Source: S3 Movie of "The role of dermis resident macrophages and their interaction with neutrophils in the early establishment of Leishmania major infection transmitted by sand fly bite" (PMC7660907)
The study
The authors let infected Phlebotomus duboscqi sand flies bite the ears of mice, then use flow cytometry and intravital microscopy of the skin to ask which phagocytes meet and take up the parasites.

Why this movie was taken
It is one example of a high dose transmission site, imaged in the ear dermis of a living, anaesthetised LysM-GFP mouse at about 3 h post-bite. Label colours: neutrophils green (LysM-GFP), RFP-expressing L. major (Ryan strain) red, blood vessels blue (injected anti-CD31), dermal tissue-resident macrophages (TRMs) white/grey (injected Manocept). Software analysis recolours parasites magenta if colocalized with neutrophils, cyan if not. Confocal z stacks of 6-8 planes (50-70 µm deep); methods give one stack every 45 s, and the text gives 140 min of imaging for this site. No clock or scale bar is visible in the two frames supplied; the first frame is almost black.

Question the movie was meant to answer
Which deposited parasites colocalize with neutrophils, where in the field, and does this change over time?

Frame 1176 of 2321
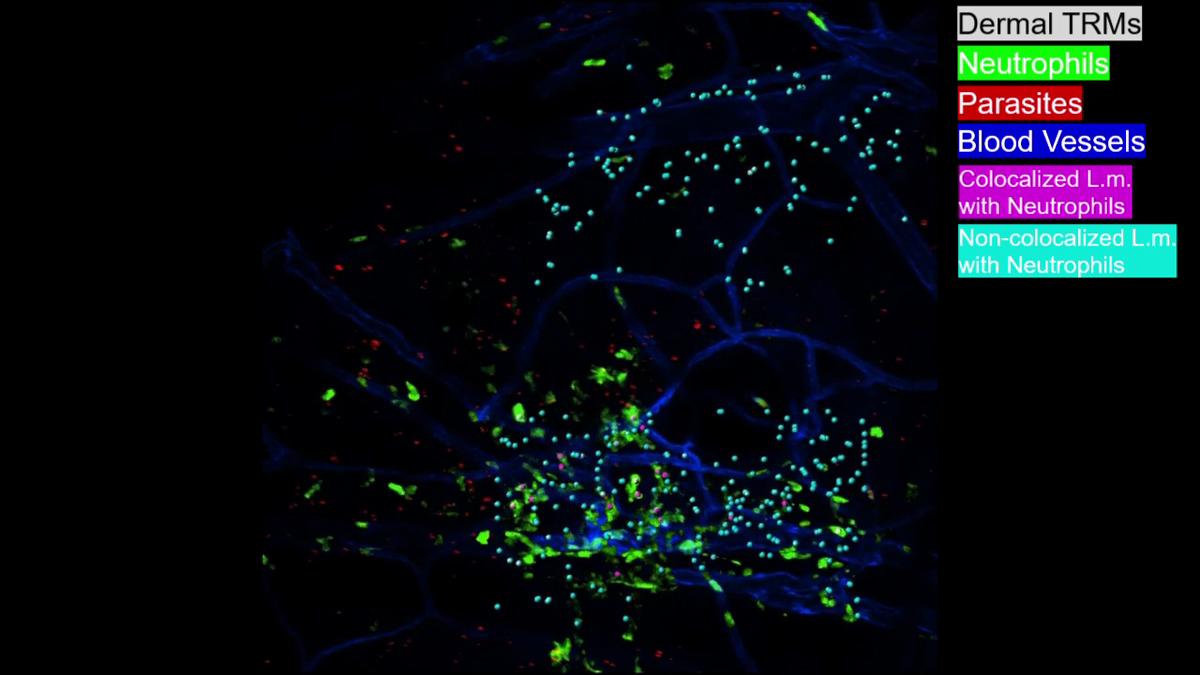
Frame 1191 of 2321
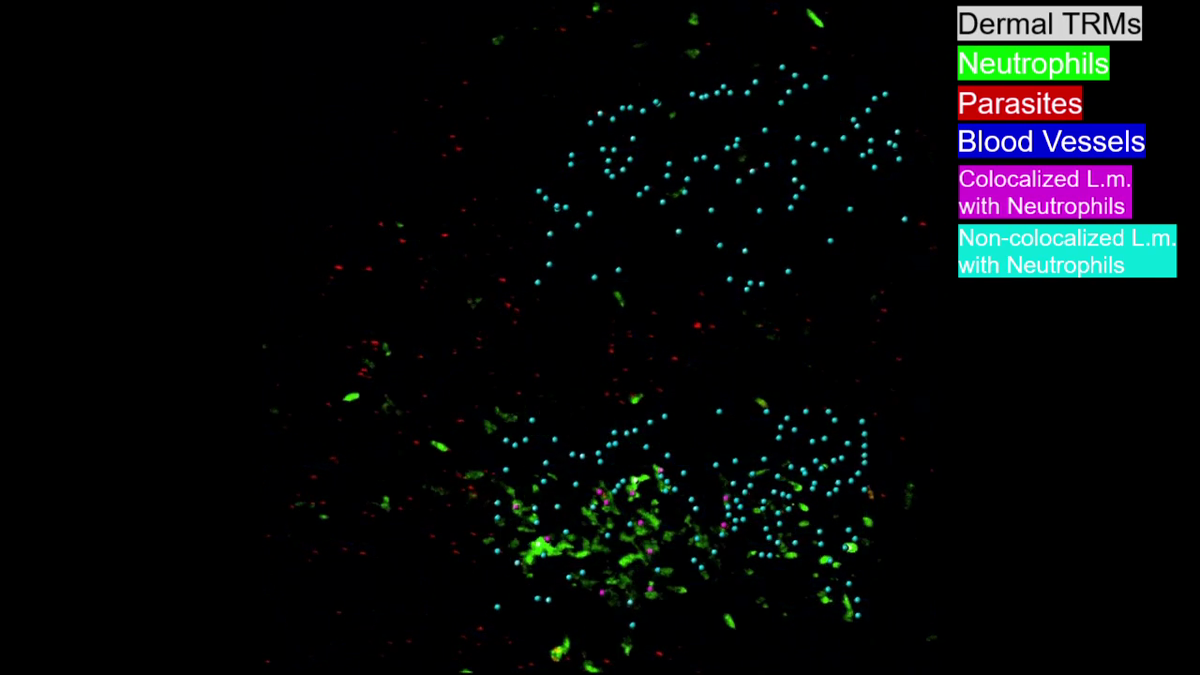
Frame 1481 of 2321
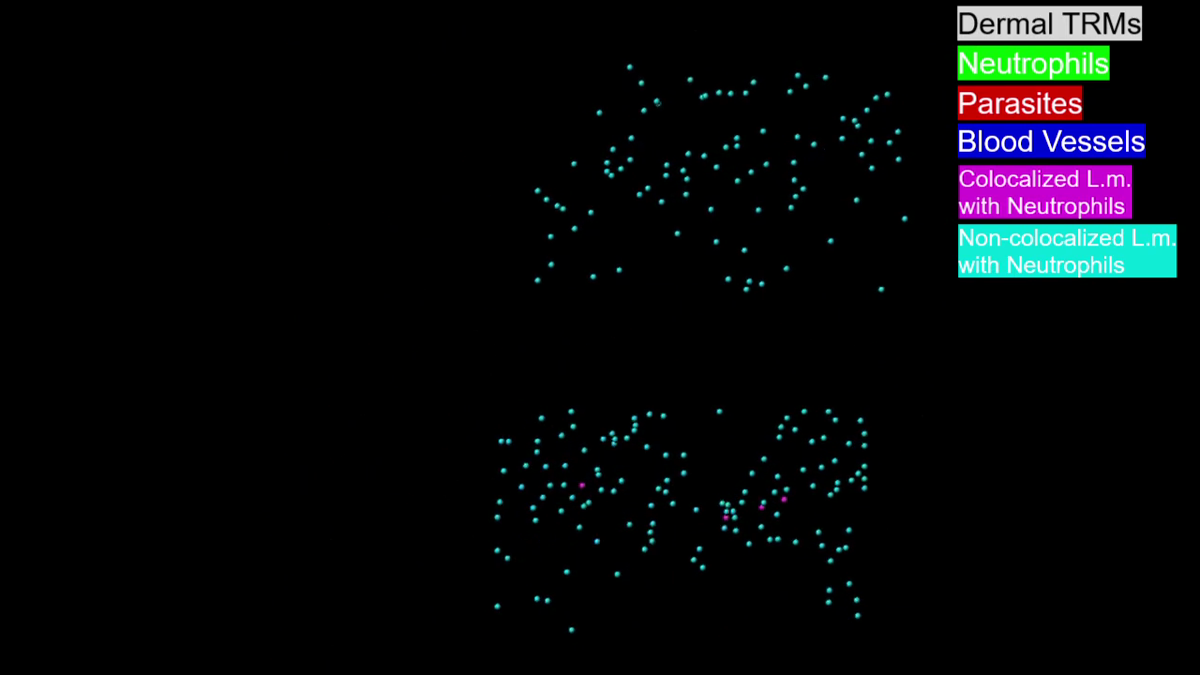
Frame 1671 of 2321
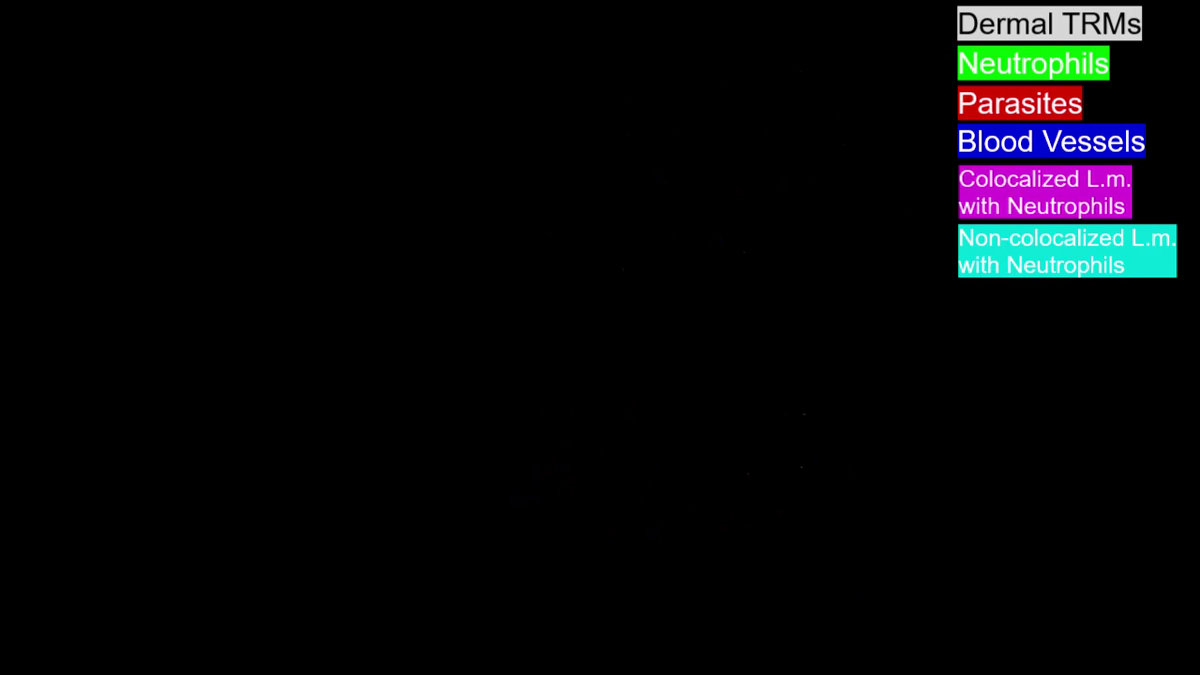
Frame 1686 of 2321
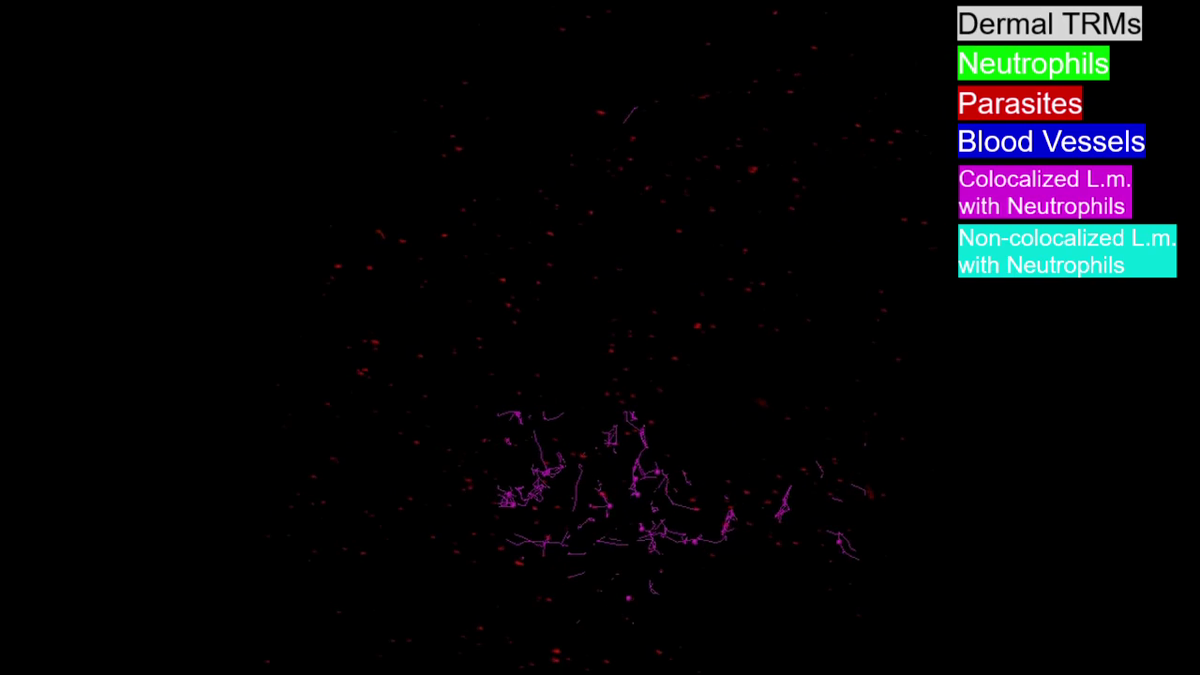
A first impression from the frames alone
Neutrophil-associated parasites keep a level number while their identity turns over quickly. Seen: colocalized marks fluctuate around 12-20 without building up. Their positions change and more than half last one sampled moment, although the swarm rearranges and enters new parasite-dotted dermis. Efficient phagocytosis that simply accumulated would give a rising, persistent count. Inference: most contacts are touch-and-release, or uptake is balanced by loss from detection. A third option is that many marks are chance overlap of crowded cells in a thick stack, with only a small stable subset being real uptake.

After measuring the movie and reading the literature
Label flicker exaggerates parasite turnover among neutrophils
At a sand fly bite the number of parasites scored as touching neutrophils stays near 15, but much of their apparent rapid exchange is the software label switching off and on while the neutrophil signal at that spot is unchanged; whether any of them were swallowed cannot be told.

Do neutrophils at a fresh sand fly bite keep the parasites they touch? The first reader saw a steady number of neutrophil-associated parasites with changing identities, and inferred touch-and-release or balanced loss.

Limits first. No internalisation test is possible in this projected, compressed movie of one site; about a quarter of volumes were unsampled and dwell was measured only in the later part. And the test most relevant to lasting capture did not support it: the labels' persistent core (14 tracks, 56% of marks) is no larger than that from displaced neutrophil signal (10-18 tracks, 39-57%).

The steady number is real and published. Magenta spheres in Region 2 average 15.3 (SD 3.2) over 57 samples with no rise. Fig 3B plots this count, with its spike to 25 and dip to 4.

The rapid turnover is overstated. Half of 266 magenta runs last one sample, but 61% of marks lie in runs of five or more, and 112 of 188 switches to cyan revert within three samples. In 49 one-sample gaps the projected GFP did not change: median 54 in the gap, 53 in the flanks, lower in 19 of 49. Of 57 exits that did not revert, 8 show neutrophil signal leaving the parasite. At frame 1481, marks drop from 15 to 4 and return to 16, while GFP in that volume is undiminished. Labels are also less persistent than GFP overlap at the same parasites (0.71 against 0.82-0.86; bootstrap difference excludes zero). Their return rate of 58% exceeds that of true or displaced GFP (25-47%). A proximity label crossing its threshold would do this; Methods describe surface-to-surface distance, but the cause is untested. A projection could also hide real separation in depth.

The labels are not random. Marks lie on GFP far more often than 10-pixel-displaced positions (66% against about 31%). Long-run marks stay on GFP even when it is taken earlier, so they sit on lasting aggregates. True-position GFP overlap is more persistent than displaced overlap, and mostly magenta tracks move more. These favour some capture but cannot establish it. Across all parasites, overlap is no greater than with time-shifted GFP, so the level count probably tracks the swarm's coverage.

Some brief contact may be real: isolated marks lie on GFP twice as often as displaced positions.

S4 does not repeat the level count, but its GFP also falls. Fig 2 and the related papers opened show uptake, without per-parasite dwell times in what I read. What remains is a technical caution: this label cannot be read as turnover.

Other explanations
1. Stable capture of a subset, about 12% as the main account. For: 17 mostly magenta tracks have median net displacement 13 px against 1.4 px for 87 never-magenta tracks; true-position GFP overlap has stay 0.83 and core share 0.62-0.68, above every displaced null at matched smoothing. Against: the labels' own core (14 tracks, 56%) is within or at the edge of the null (10-18 tracks, 39-57%); mislinking in the swarm could create displacement.
2. Touch-and-release contact as the main cause, about 10%. For: 50% single-sample runs, above the displaced null (29-46%); isolated marks lie on GFP 60% of the time against about 31% displaced and 27-40% at earlier times (n=52). Against: only 8 of 57 non-returning exits lose projected GFP.
3. Uptake balanced by loss from detection, about 5%. For: spheres fall 128 to 111. Against: marked spheres more often turn cyan (206-225) than vanish (40-88), and reverse gains nearly match (190-216).
4. Chance overlap alone, about 3%. For: all parasites overlap GFP 21%, no more than time-shifted GFP (16-23%), and the core matches the null. Against: marks fall from 66% to about 31% on GFP with a 10-pixel shift, so labels do follow local GFP.
Bleaching in S3: no sustained GFP decline in Region 2.

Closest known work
Nearest is the source, PMC7660907 (opened): same count over time (Fig 3B). Left as new: only the per-parasite label dwell, gap and null analysis, a technical caution.
PMC8302578 (opened): two-photon imaging of L. major in skin; neutrophils arrive within 2 h and phagocytose parasites, and speed varies with distance to parasites; no per-parasite contact durations in the passages read; needle rather than fly.
PMC4447405 (opened): L. mexicana inside neutrophils confirmed by two-photon imaging, parasitized neutrophils peaking at 12-24 h; different species, needle, later times, no dwell times in the passages read.
PMC3280984 (opened for imaging terms, no match; abstract opening seen): neutrophils are the main early infected cells.
PMC2606057 (2008 two-photon study, id from memory) could not be opened.

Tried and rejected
My own first reading, that nine of 15 marks are a neutrophil-held core: withdrawn, since displaced GFP gives an equal core. My claim that labels persist less than every chance overlap: narrowed, because at weak smoothing the null reaches 0.72 against 0.71. Taking 1481-1671 as the whole recording. GFP dimming behind the 4-mark frame. Bleaching behind the level count. Counts from segments with neutrophils overlaid: green hides spheres. Label-to-GFP offset tested at seven values; AUC peaks at 0.91 at 1268 frames.

